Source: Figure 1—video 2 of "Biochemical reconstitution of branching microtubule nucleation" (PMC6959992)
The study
The authors use Xenopus laevis egg extract and purified proteins to ask what is needed for new microtubules to nucleate from existing ones (branching microtubule nucleation).

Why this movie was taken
It is a cell-free test in a flow chamber with three sequential solutions. First, single microtubules formed on the glass in egg extract with Alexa568 tubulin (shown green); the chamber was then washed with buffer containing taxol. Second, extract with RanQ69L (constitutively active Ran, used to release branching factors) and nocodazole (blocks new microtubule formation), without fluorescent tubulin, was incubated for 5 min and unbound protein washed out. Third, purified Cy5 tubulin (shown red), GTP and the microtubule-associated protein XMAP215 were added, without extract. Vanadate was used in the extract steps to prevent sliding. Single-panel two-colour TIRF; one image every 2 s; printed clock 0 to 44 seconds. Scale bar 10 µm.

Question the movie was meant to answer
After the extract has been washed out, what does purified tubulin with XMAP215 do in the chamber, and where, relative to the pre-existing microtubules?

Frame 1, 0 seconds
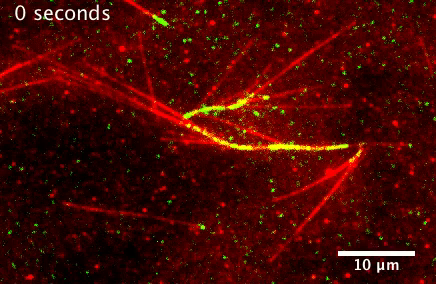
This is a stripped-down test of branching nucleation, in which an existing microtubule serves as the platform for starting a new one. The Alexa568 microtubules are the old templates, made in extract and stabilised by taxol. The second extract could load factors onto them while nocodazole suppressed new assembly. From other work, the likely candidates are augmin, which binds the lattice and recruits the γ-tubulin ring complex, and TPX2, which active Ran releases from importins. Soluble extract is now gone, so Cy5 tubulin reports only polymer assembled in the last step, with XMAP215 as polymerase and possible nucleation partner. The test is whether factors left on the templates are enough.

Assembly is already well under way at clock 0. Cy5 microtubules, some over 15 µm long, fan out from the curved templates, many at shallow angles, as expected of branches. Their births preceded this frame, so growth from template ends, or capture of microtubules formed elsewhere, remains possible for some. A short Alexa568 piece near the top appears to continue into Cy5 polymer, probably by end elongation, and one long Cy5 microtubule lies apart, meeting only an Alexa568 speck. Cy5 signal along the templates may be new microtubules running alongside them.

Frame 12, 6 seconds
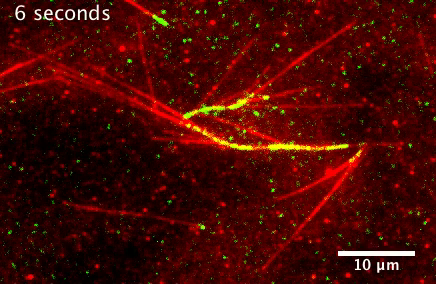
Cy5 microtubules are elongating by adding purified tubulin at their free ends, while their template-side ends stay in place. The horizontal microtubule running outward below the upper template's tip gains nearly 2 µm in 6 s. The long one descending from the short template at lower right gains about 1.3 µm, and the low-angle one leaving the lower template on the opposite side gains about 1 µm. These rough rates, around 10–17 µm/min, are fast for tubulin alone and fit XMAP215 acting as a polymerase at plus ends. These ends are the far ones, so plus ends probably face outward, with minus ends held near the old lattice, as expected for branches.

Growth also happens along the lower template itself. One Cy5 tip starts to creep out from the template's bend and another runs along its edge from near mid-length, both heading toward the point where the two templates converge. The Cy5 microtubule that bridges the templates lengthens the same way. These look like shallow branches leaving the old lattice, but overlap with bright polymer hides where and when each began.

Other tips, including the slightly rising and the long steep ones, barely move, perhaps because they are pausing. The Alexa568 templates are unchanged, consistent with taxol stabilisation.

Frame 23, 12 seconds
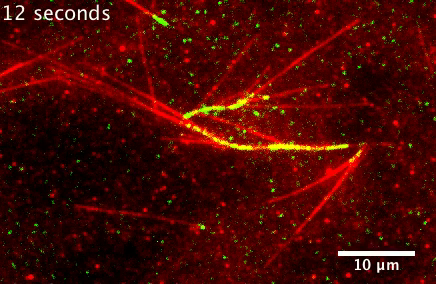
The Cy5 microtubules now show both sides of dynamic instability: most keep growing outward, while three shorten. The branch rising slightly from the upper template's tip begins to advance after a pause and gains about 1.5 µm. The shorter branch from the lower-right template gains about 1 µm, so XMAP215-assisted elongation probably continues.

By contrast, the low-angle microtubule that had been growing from the lower template retreats by just over 1 µm, and the solitary one near the Alexa568 speck shortens progressively from its far end by about 1.5 µm. The long one descending from the short template also gives back over half a micron. These ends have probably lost their stabilising GTP-tubulin caps. The losses indicate that leftover taxol is not stabilising all the new polymer, while the Alexa568 templates remain intact.

The two tips running along the lower template keep moving toward its inner end, the one leaving the bend at roughly 7 µm/min. That slow, steady advance beside the old lattice fits new microtubules growing nearly parallel to it rather than dye spreading over the template. Template-side ends elsewhere hold their positions, consistent with anchored minus ends.

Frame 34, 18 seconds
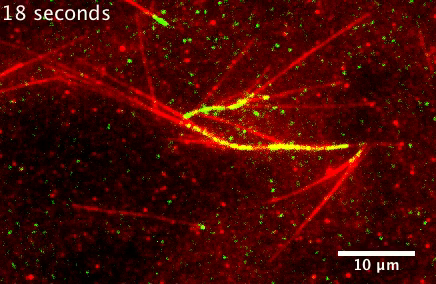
The Cy5 microtubules continue to switch state independently, so this interval shows dynamic instability after nucleation. The branch rising slightly from the upper template's tip and its steeper, longer neighbour each gain about 1.5 µm, roughly 15 µm/min, which fits continued XMAP215-assisted plus-end growth. A faint Cy5 microtubule beyond the lower template's outer end advances by up to 1 µm. Because it lies nearly in line with that template, it could be an end extension rather than a branch.

Meanwhile, the low-angle microtubule on the lower template keeps shortening, and the long one descending from the short template loses another half micron or so, probably after losing its GTP cap. The solitary microtubule shortens a little more until about 14 s and then turns round, regaining over half a micron by 18 s, an early rescue. Neighbours sharing the same solution behave differently, so the changes probably reflect individual tip states rather than general tubulin depletion.

The tip leaving the lower template's bend gains nearly another micron, and the bridging microtubule reaches close to the upper template's inner end after adding about 2 µm since the start. Both grow toward the side where the templates converge. Template-side ends still hold.

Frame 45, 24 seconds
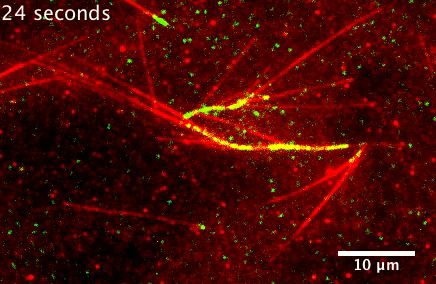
Two Cy5 microtubules that had been losing polymer are now growing, the rescue side of dynamic instability. The low-angle one on the lower template regains about 1.5 µm after its earlier retreat. The solitary microtubule continues the regrowth it had begun before 18 s, adding about 1 µm and stopping where its far end first lay. GTP-tubulin has probably re-formed a cap at each tip. XMAP215 could then speed regrowth, though leftover taxol may also favour rescue.

The long steep branch from the upper template gains nearly 2 µm and its slightly rising neighbour about 1.3 µm. The horizontal one pushes out by about half a micron and then slips back, ending almost where it began, while the two microtubules from the short lower-right template nearly stall. Beyond the point where the templates converge, a microtubule rising steeply from the Cy5 bundle has stopped growing and starts to shorten. Regrowth beside stalled and shrinking tips argues again against general tubulin depletion and fits tip-by-tip control.

The tips beside the lower template still advance toward its inner end. Template-side ends stay put, and I see no branch start in open view.

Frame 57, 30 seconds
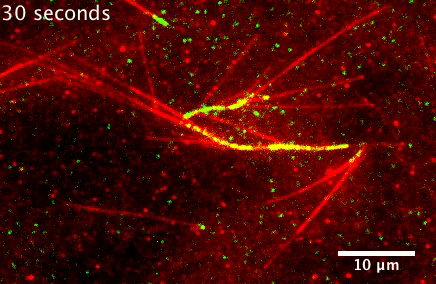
Catastrophe and sustained growth now occur side by side. A microtubule rising steeply from the Cy5 bundle, beyond the point where the templates converge, drops by about 1.6 µm between 24 and 28 s, completing a loss of over 2 µm in 6 s. At roughly 20 µm/min this is the clearest catastrophe so far, and it removes what the tip had added since the start and then halts. A faint microtubule crossing the same bundle loses nearly 2 µm, probably also by depolymerisation, although a tip lifting out of the TIRF field would look similar.

Regrowth of the low-angle Cy5 microtubule on the lower template persists: it adds about another 1.4 µm, so its rescue has become sustained elongation, probably with a restored GTP cap. The long microtubule descending from the short template has also resumed growing, gaining roughly 1 µm. The slightly rising branch from the upper template gains about 1.4 µm and its long steep neighbour about 1 µm, still consistent with XMAP215-assisted growth. The horizontal branch remains stalled, and the solitary microtubule holds its length.

The two tips beside the lower template keep advancing toward its inner end. The one on its edge has become easy to see near the bend, which supports the view that Cy5 lining this template is newly assembled polymer growing along it.

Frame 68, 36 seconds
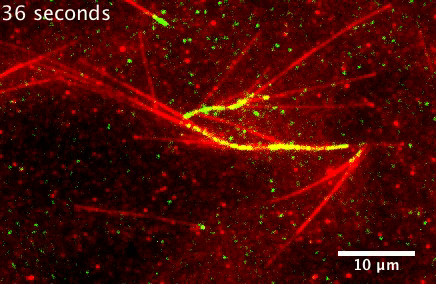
The Cy5 population is still turning over tip by tip, with rescued growth at some ends and renewed loss at others. The low-angle microtubule on the lower template gains about another 1.6 µm. Since its rescue it has added roughly 4.5 µm in 18 s, near 15 µm/min, as expected if XMAP215 is feeding tubulin to a recapped plus end. The slightly rising branch from the upper template gains about 1.5 µm, while its long steep neighbour slows to about 0.5 µm and the horizontal one remains stalled.

The solitary microtubule loses about 1.3 µm again from its far end, so its earlier rescue was short-lived. Its other end still rests at the Alexa568 speck. Both microtubules from the short lower-right template also shorten, by about half a micron to a micron. Such limited losses, rather than complete collapse, suggest brief catastrophes or shrinkage slowed by residual taxol.

On the lower template, the edge tip advances by about 1 µm and the tip that left the bend by somewhat less, both still toward the inner end. The Alexa568 templates and template-side ends stay put, and I see no branch start in open view.

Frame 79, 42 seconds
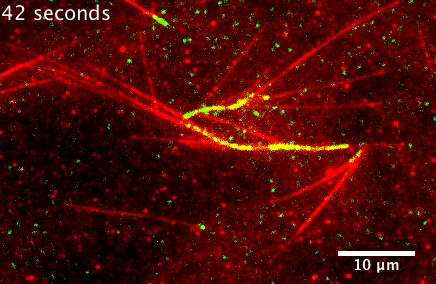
Growth has resumed at several Cy5 ends that had been stalled or shrinking, while the low-angle microtubule on the lower template, lately the steadiest grower, has nearly paused. The horizontal branch adds about 1 µm after its long stall. The solitary microtubule regains over 1 µm at its far end, a second rescue, so it keeps switching state, and again it stops at the same place. The slightly rising branch and its long steep neighbour each gain a little over 1 µm, still consistent with XMAP215-assisted elongation.

The long microtubule descending from the short template shortens only slightly, by less than half a micron, and its outer stretch looks fainter but persists. Dim polymer with an almost unmoved tip points to a stretch lying slightly farther from the glass, not to a catastrophe. Its shorter neighbour, sharing the same template, gains about half a micron.

The tip that left the lower template's bend advances by about another 1 µm, its fastest interval, and the edge tip still creeps forward. Both add polymer nearly parallel to the old lattice. Template-side ends remain fixed. The fan stays consistent with template-based nucleation, but most births preceded the recording.

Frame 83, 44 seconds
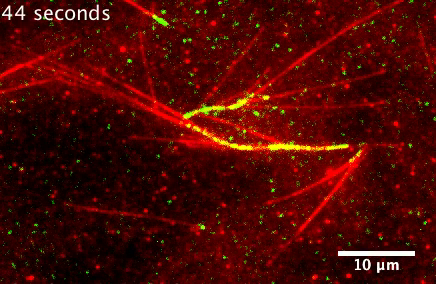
Several Cy5 microtubules keep elongating at their outer ends in this last 2 s. The horizontal branch, both microtubules from the short lower-right template and a thin steep one rising from the inner part of the upper template each gain about 0.3–0.4 µm, near 10 µm/min and still consistent with XMAP215-assisted growth. The slightly rising branch and the solitary microtubule barely change, and the long steep branch has reached the edge of the field.

Template-side ends hold. Over the recording, purified tubulin with XMAP215 has sustained a dynamic fan around the old microtubules after extract removal, and it has also kept extending microtubules along the lower template, one of which has grown 4–5 µm out from the bend. That arrangement supports template-bound factors being enough for branching. No birth is seen in the open, since these shallow branches start inside bright overlapping polymer, and without a control this movie cannot show which factors are required.

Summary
Pre-existing Alexa568 microtubules, stabilised by taxol and exposed to extract, serve as platforms in a chamber now supplied with purified Cy5 tubulin, GTP and XMAP215. By clock 0 a fan of Cy5 microtubules already surrounded them, so most nucleation preceded the recording. From 0 to 44 s the Cy5 microtubules lengthened mainly at their outer ends while template-side ends held, as expected if plus ends face outward and minus ends are anchored. The slightly rising branch from the upper template gained about 9 µm (near 14 µm/min once it moved, after about 8 s) and its long steep neighbour at least 6 µm before reaching the edge of the field, fast growth that fits XMAP215 polymerase activity. Tips also advanced along the lower template toward its inner end: one emerged 4–5 µm from the bend at about 6 µm/min, and one ran about 7 µm along its edge. Growth varied by tip. The horizontal branch stalled from about 24 to 36 s, the low-angle microtubule shrank, was rescued at 18 s and grew about 15 µm/min, and a steep microtubule beyond the templates' inner ends lost over 2 µm between 22 and 28 s. Templates stayed intact.

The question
Purified tubulin with XMAP215 assembles into Cy5 microtubules that mostly fan out from the old Alexa568 microtubules, or grow nearly parallel along them, and keep elongating. This fits branching by factors left on the templates after extract washout. In other work XMAP215 strongly raises nucleation from the γ-tubulin ring complex (PMC7338055), so it may help start branches as well as extend them. The movie answers partly. The arrangement is clear at clock 0, and comparing 0, 12, 24, 36 and 44 s shows outward growth from stationary template-side ends. Most births precede the recording, and the microtubules that appear along the lower template start inside overlapping polymer, so capture or end elongation could explain some microtubules; a few lie apart from any long template. With no control shown, the movie cannot establish that XMAP215 or any particular bound factor is required.

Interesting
1. Cy5 microtubules sharing a template point broadly the same way: outward beyond the upper template's tip, but the opposite way from the lower template. On the lower template the low-angle microtubule, the bridging one and both tips running alongside all grow toward the inner end. Branches may inherit template polarity, as in RanGTP extract, where branches form nearly parallel to their mothers (PMC10881172). Fairly sure of the pattern; template polarity is unknown. Test: mark template plus ends, or track EB1 on branches.

2. Cy5 signal lines most of the lower template but is weak along the inner upper template and nearly absent from the short Alexa568 piece near the top, which argues against simple bleed-through. Moving tips beside the lower template show that at least part of this lining is near-parallel microtubules; uneven loading of branching factors could explain why templates differ. Fairly sure of the pattern, unsure why it is uneven. Test: label augmin, TPX2 or γ-tubulin before adding tubulin and record from the first second.

3. The solitary microtubule's far end alternates between two positions (0, 24 and 44 s versus 12 and 36 s), and both regrowths stop at the outer one, where a faint fixed Cy5 speck remains when the end has withdrawn. The end passes through intermediate lengths each way, which favours shrinkage and rescue, but the outer stretch first dims while the tip stays bright, so swaying through the TIRF field remains possible. Low to moderate confidence. Test: combine TIRF with widefield or interference reflection imaging.

